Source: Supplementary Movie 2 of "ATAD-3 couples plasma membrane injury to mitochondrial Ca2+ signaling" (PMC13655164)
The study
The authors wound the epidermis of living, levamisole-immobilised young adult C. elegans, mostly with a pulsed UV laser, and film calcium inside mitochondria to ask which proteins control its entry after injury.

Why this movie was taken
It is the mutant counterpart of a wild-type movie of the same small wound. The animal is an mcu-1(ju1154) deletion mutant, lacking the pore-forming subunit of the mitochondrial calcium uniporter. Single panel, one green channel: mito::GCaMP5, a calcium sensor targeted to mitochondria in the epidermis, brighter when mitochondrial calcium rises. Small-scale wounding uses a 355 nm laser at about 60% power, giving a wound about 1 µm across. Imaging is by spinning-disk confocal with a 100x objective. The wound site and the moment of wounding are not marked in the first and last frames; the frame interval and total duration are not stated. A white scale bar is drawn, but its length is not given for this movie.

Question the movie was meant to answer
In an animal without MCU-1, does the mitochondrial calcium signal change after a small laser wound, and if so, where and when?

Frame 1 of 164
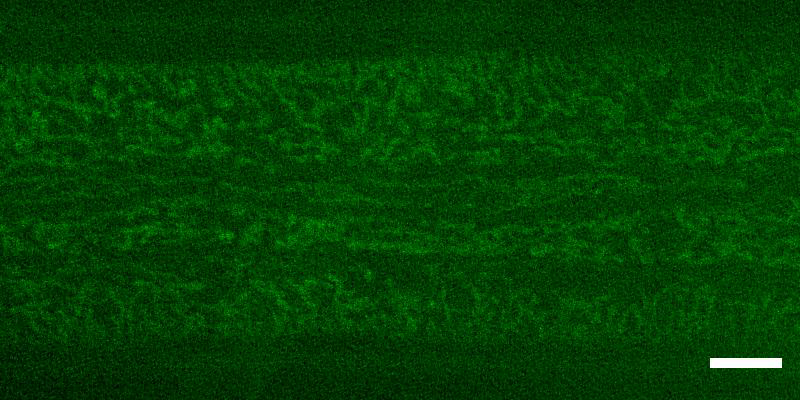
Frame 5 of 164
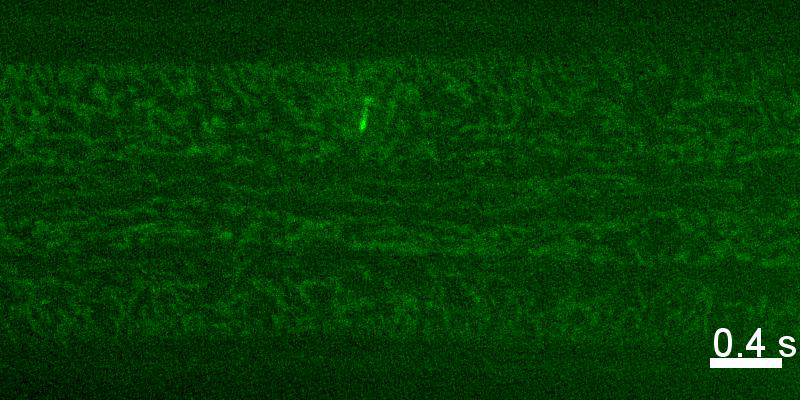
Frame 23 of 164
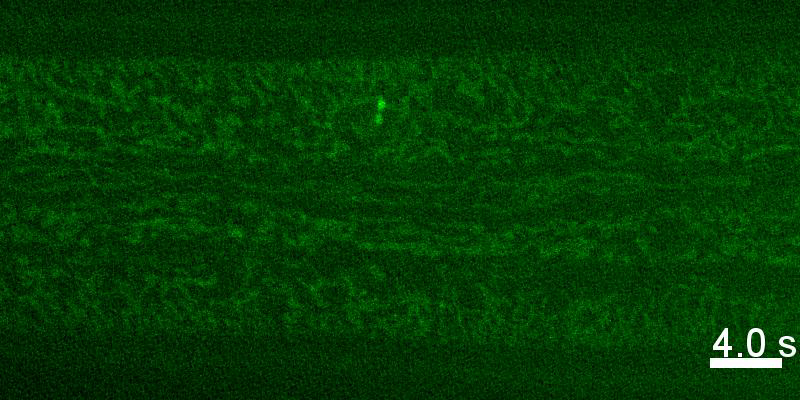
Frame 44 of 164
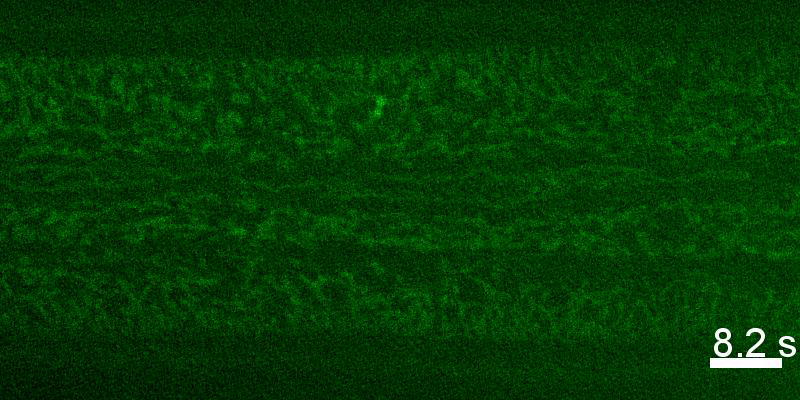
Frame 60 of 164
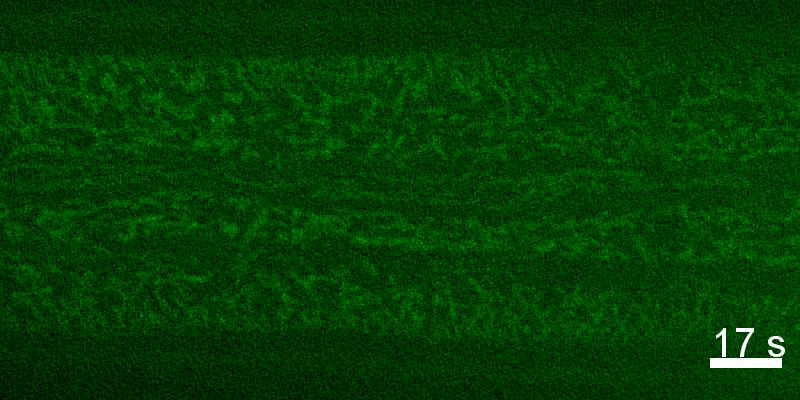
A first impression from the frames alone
One mitochondrion brightens strongly despite loss of the uniporter pore. Seen: one rod on an already visible thread rises from 0.2 s, is bright along its length by about 1.0 s, then fades until about 13 s, while its neighbours stay near baseline. Known: MCU-1 is the uniporter's pore, so rapid uptake by the main route should be absent. Inference: calcium either entered by a minor route that works only at very high local calcium, or passed through an inner membrane damaged by the laser. The all-or-none contrast with adjacent threads suggests a threshold or direct damage, not a graded response. The same mutant fills its mitochondria after a large wound in another movie of the paper, so this may be the smallest case of that route.

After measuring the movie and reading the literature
One wound-site mitochondrion flares, then fades below baseline
In one worm lacking the main mitochondrial calcium channel, a tiny laser wound made a single mitochondrion at the wound flare for about ten seconds, then shorten, bead and end dimmer than it began, which fits local damage better than a hidden calcium-uptake route, though the cause was not tested.

No test here can establish the cause: the movie has no voltage dye, no calcium-insensitive marker and no second small-wound mcu-1 animal. What follows is one rod in one worm.

The worm lacks MCU-1, the pore through which mitochondria normally take up calcium. After a 1 um laser wound one mitochondrion nevertheless lights up, as the first reader saw. With drift corrected, a thread visible before the wound rises from 0.2 s, peaks at about five times its starting signal at 1.2 s (dF/F0 3.9, partly saturated) and returns to baseline at about 13-15 s.

Two features were missed. The rod is bright along its length, then becomes two beads that draw together, from about 4.6 to 2.6 um in 8 s. Later its place is dimmer than before the wound: 0.62 of the start, against 0.88 +/- 0.09 in 17 threads. A second, cruder null was weaker (1 of 16), and the drop came only after 17 s. Also, a diffuse haze spreads about 8 um and mostly subsides within 5 s, with nearly six times the rod's summed light. Ten neighbouring threads gain no contrast within it; seven far ones behave the same. The haze may be cytosolic calcium or spilled sensor; this is untested, and the wild-type haze is narrower.

Wild type is the positive control for the measurement: 5-13 bright objects and about 5,000-6,400 pixels from 1 s, held for two minutes.

Damage to the mitochondrion at the wound is my preferred reading (about 55%), from its place at the authors' arrow, beading, shortening and dimmer end. Against it stand the one-second rise, the gradual fade, and emre-1, where one followed rod some 33 um from the wound brightens alone from about 2.4 s, too far for a laser hit. That rod stays bright, and uptake in mcu-1 spreads only after about 30 s. Loss from focus is also possible.

Most of this is in the source paper. Supplementary Fig. 1a appears to show this animal with the speck at the arrow at 5 s, and 1b plots about 0.9 at 5 s across eight worms, gone by 120 s. "Abolished" overstates that plot. The text offers direct damage for single mitochondria after large wounds only. Left over are the beading, dimmer end and haze, and wound-induced fragmentation in mcu-1 is already known (PMC7044169).

The file labelled large-wound mcu-1 looks wild type; Movies 3 and 4 may be swapped, but Movie 3 could not be opened.

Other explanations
1. MCU-independent uptake into an intact mitochondrion at very high local calcium (perhaps ATAD-3-linked): about 25%. For: in emre-1, 1 distant rod followed (about 240 px, about 33 um from the wound, whose position was judged by eye) brightens alone from about 2.4 s, saturates by 4.4 s and is bright to at least 77 s. Against: that rod stays bright, ours collapses; it is another mutant and a larger wound; spreading uptake in mcu-1 is reported only after about 30 s.
2. Permeability transition or swelling after overload: about 12%; not separable from damage without a voltage dye.
3. Non-calcium signal (autofluorescence, matrix pH): about 8%. Against: it follows an existing thread and rises over 1 s with a spreading haze.
Haze: cytosolic calcium seen by mistargeted or out-of-focus sensor, or sensor spilled from a broken mitochondrion. Untested. Against the simple cytosolic reading: the wild-type haze is narrower (15 counts at 6-12 px, 4.5 at 20-30 px, a check, v about 15 above baseline at 20-30 px here), though display scaling differs between files.

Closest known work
Nearest: PMC13655164 (source, opened): same animal apparently in Supplementary Fig. 1a, residual transient in 1b, direct-damage reading for large wounds. Left as new: only the descriptive detail of one rod (beading, shortening, dimmer end) and the haze.
PMC7044169 (passages opened): laser wounding destroys the local epidermal mitochondrial network within seconds, and mcu-1(ju1154) mitochondria still fragment; same tissue and laser type; no mitochondrial calcium in the passages read. It makes beading near a wound expected.
PMC7855202 (review, passages opened): summarises Xu and Chisholm 2014, MCU-1-dependent uptake and mtROS flashes around wounds. The 2014 paper was not found or read.
PMC7696937 (passages opened): mcu-1 worms keep small pharyngeal mitochondrial calcium oscillations and a reduced carbachol response; no wound, no single mitochondrion.
PMC7525533 (abstract only): residual uptake without MCU in zebrafish cones.

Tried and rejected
The first mask included the time stamp and was discarded. Fixed-position measurement made the rod fade too early because of about 13 px of drift; replaced by registration (a check failed on a library argument). In-plane blur of the rod as the haze source was rejected by summed intensity. Neighbour uptake was rejected by thread contrast; within 4-12 px contrast even falls, 20 to 12, probably because rod glow fills the gaps, so the test is weak there. Shifted-mask null for loss: same direction, weaker, 1 of 16. Fixed-position emre-1 traces are spoiled by drift; 1 distant rod was followed by local maximum. That the mutant fills after a large wound could not be checked in the movie file, which looks wild type; Supplementary Fig. 1c shows it.

